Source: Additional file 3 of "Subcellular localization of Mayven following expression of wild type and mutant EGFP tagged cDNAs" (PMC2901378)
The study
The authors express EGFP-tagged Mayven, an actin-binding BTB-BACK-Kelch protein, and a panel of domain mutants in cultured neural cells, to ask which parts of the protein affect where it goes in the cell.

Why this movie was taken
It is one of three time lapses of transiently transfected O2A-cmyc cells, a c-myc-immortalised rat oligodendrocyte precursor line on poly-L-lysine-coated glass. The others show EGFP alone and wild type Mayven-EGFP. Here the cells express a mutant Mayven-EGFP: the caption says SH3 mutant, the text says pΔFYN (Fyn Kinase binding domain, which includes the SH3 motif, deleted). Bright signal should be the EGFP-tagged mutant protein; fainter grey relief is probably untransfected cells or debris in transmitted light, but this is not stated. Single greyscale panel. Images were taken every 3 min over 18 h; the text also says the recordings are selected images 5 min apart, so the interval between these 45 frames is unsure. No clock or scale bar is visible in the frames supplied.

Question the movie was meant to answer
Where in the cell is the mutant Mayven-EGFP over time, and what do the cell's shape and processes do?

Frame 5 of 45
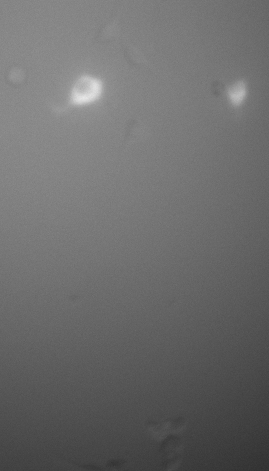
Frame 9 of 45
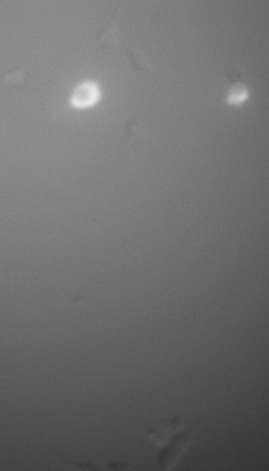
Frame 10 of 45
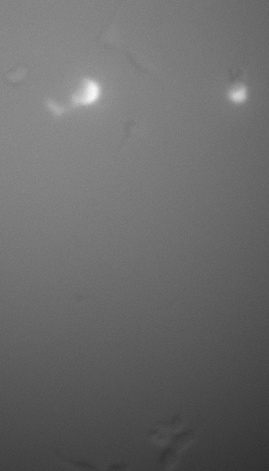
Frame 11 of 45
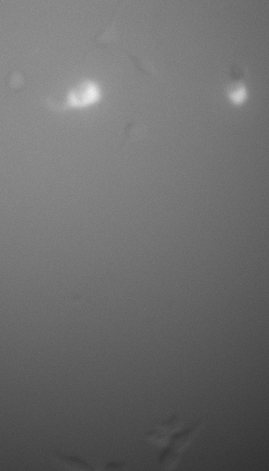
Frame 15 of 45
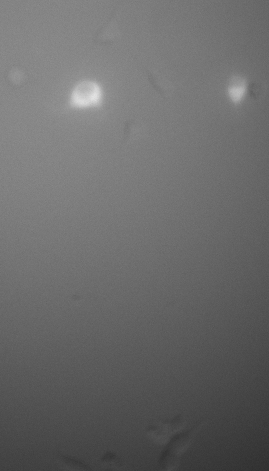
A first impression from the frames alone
Successive terminal pads reappear on the same patch of substrate and partly in the same footprint. Seen: the tip or pad in frames 4-5, 10, 19, 26, 32 and 33 lies at nearly the same place relative to the faint round neighbour. By eye the scatter is a small fraction of a body width, although the body shifts and reshapes between events. The slanted pad of frame 10, the wisp of frame 11 and the outer arm of the V in frame 33 also lie along nearly the same short diagonal. The notes describe a repeated cell pole, but this looks like a repeated place on the glass. Inference: the cell may leave an adhesive footprint, a retraction fibre or a sub-detection process that is intermittently refilled, so apparent retractions could partly be emptying and refilling of one persistent thin process. A local coating difference is an alternative. If so, calling the mutant's processes short-lived would be too strong.

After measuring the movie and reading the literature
A vanishing cell arm lingers as faint signal
In one oligodendrocyte-precursor cell, an arm that seems to come and go still gives a faint signal at nearly the same place in all 21 dim frames between or beside its five bright appearances (frames 2-35), so the arm may be dimming and brightening rather than withdrawing, until it is lost around frame 36.

What cannot be settled here comes first. No membrane or adhesion marker was used, the frame interval is uncertain, and stage drift is too small to tell glass-fixed from sensor-fixed signal. The result concerns one process of one cell.

The first reader saw the lower-left process reappear on the same patch of glass. That is confirmed to within about 4 px on a body about 30 px long. The V-shaped pads of frames 10 and 33 match at r = 0.98 with no shift although the body had moved 4.5 px. This is the best of ten pairs compared; the others match at r = 0.92-0.97 with offsets from 0.5 to about 4 px. Over 33 frames the pattern does not follow the body (slopes -0.16 +/- 0.11 and 0.05 +/- 0.13).

The more telling result lies outside the five bright events. A matched filter that leaves out neighbouring events finds the pattern in 21 of 21 dim frames from 2 to 35, each above its own rotated controls, and still 21 of 21 when only pixels at least 14 px from the body are used. The averaged dim frames show a faint bent stalk and pad. After frame 36 it is essentially gone: 3 of 10 frames slightly exceed their control, but the median is 0.1 and none after frame 36 reaches 1 grey level. Cruder measures were less clear: a window sum put only 1 of 16 dim frames above background, and a sector test found 20 of 34.

I read this as a thin process that stays in place and is filled or widened from time to time. Seen: lasting dim signal, its form, its place and its loss. Untested: continuous membrane, adhesion and filling. Pad signal shows no link with body intensity, so transfer of cytoplasm is not shown. A labelled remnant or footprint that is re-covered remains possible.

In the wild type movie, one stalk fades to near noise below a bright tip and returns two frames later; that shows such fading can happen, but it is not the same pattern. The EGFP movie shows no repeat. Nothing can be assigned to the mutation.

The paper describes mutant protein as absent from process tips in this movie; Figs 2, 7 and 8 show fixed cells and do not report this. The nearest work is cyclic growth-cone enlargement by actin waves in neurons. What is left as new is a single case in an oligodendrocyte-precursor line, useful mainly as a caution that a vanished process may still be there, dim.

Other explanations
1. Full withdrawal and regrowth to an adhesive footprint or better-coated patch. For: explains one place; footprints are known in other cells. Against: needs labelled material left in 21 of 21 dim frames. Untested. About 15%.
2. A labelled remnant or retraction fibre left on the glass and re-covered each time. For: explains dim distal signal. Against: averaged dim signal has no gap toward the body, though blur could hide a gap, and it disappears after frame 36. About 15%.
3. A preferred cell pole with no memory of the glass. For: the angle is also steady. Against: position does not follow the body (slopes about 0). About 5%.
4. Halo, focus, codec or sensor ghost. Against: 21 of 21 survives at 14 px or more from the body; rotated nulls low; noise independent; focus proxies flat; lost after frame 36. Still open: drift does not separate glass from sensor. About 3%.
5. Transmitted-light relief, from the process itself or from debris beneath it. The first would still be a persistent process. Static debris should not disappear near frame 36, but could drift away. About 7%.

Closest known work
Nearest: PMC5741660 (opened in part). Hippocampal neurites: actin waves reaching the tip transiently retract and enlarge the growth cone in cycles, without net elongation. Same: cyclic tip enlargement on a lasting process. Differs: neurons, and the wave is seen travelling; here no wave is resolved.
PMC4805541 (opened in part): actin waves widen neurite shafts and raise cytoplasmic volume in and behind the wave. Same: transient filling. Differs: neurons, actin and volume markers.
PMC8257581 (opened in part): MDCK cells deposit long-lived footprints that guide their return. Same: return to visited ground. Differs: whole cells on patterned tracks.
PMC7614879 (opened in part): states that daughter cells respread along retraction fibres into the mother's footprint. Differs: mitosis, epithelial cells.
PMC3676349 (opened in part): oligodendrocyte processes regenerate after severing or NMDA. Differs: injury; no analysis of one re-used place in the passages read.
PMC3648797 (abstract only): OPCs swell before the soma moves; a lead only.
Left as new: in one O2A-cmyc cell, a process position keeps dim signal across five bright events before it is lost.

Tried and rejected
Window-sum intensity: 1 of 16 dim frames above 2 control SD because background windows differ; replaced by a plane-corrected matched filter with rotated nulls. Sector test beside the body: 20 of 34 frames. First pad-position scatter used a fixed window that favours a glass-fixed answer; replaced by wider and shift searches. Sensor-versus-glass test: undecided twice. Pad against body intensity: no link. Pad against focus proxies: no link. Automatic stalk readout in the wild type movie was contaminated by other processes and is not used.

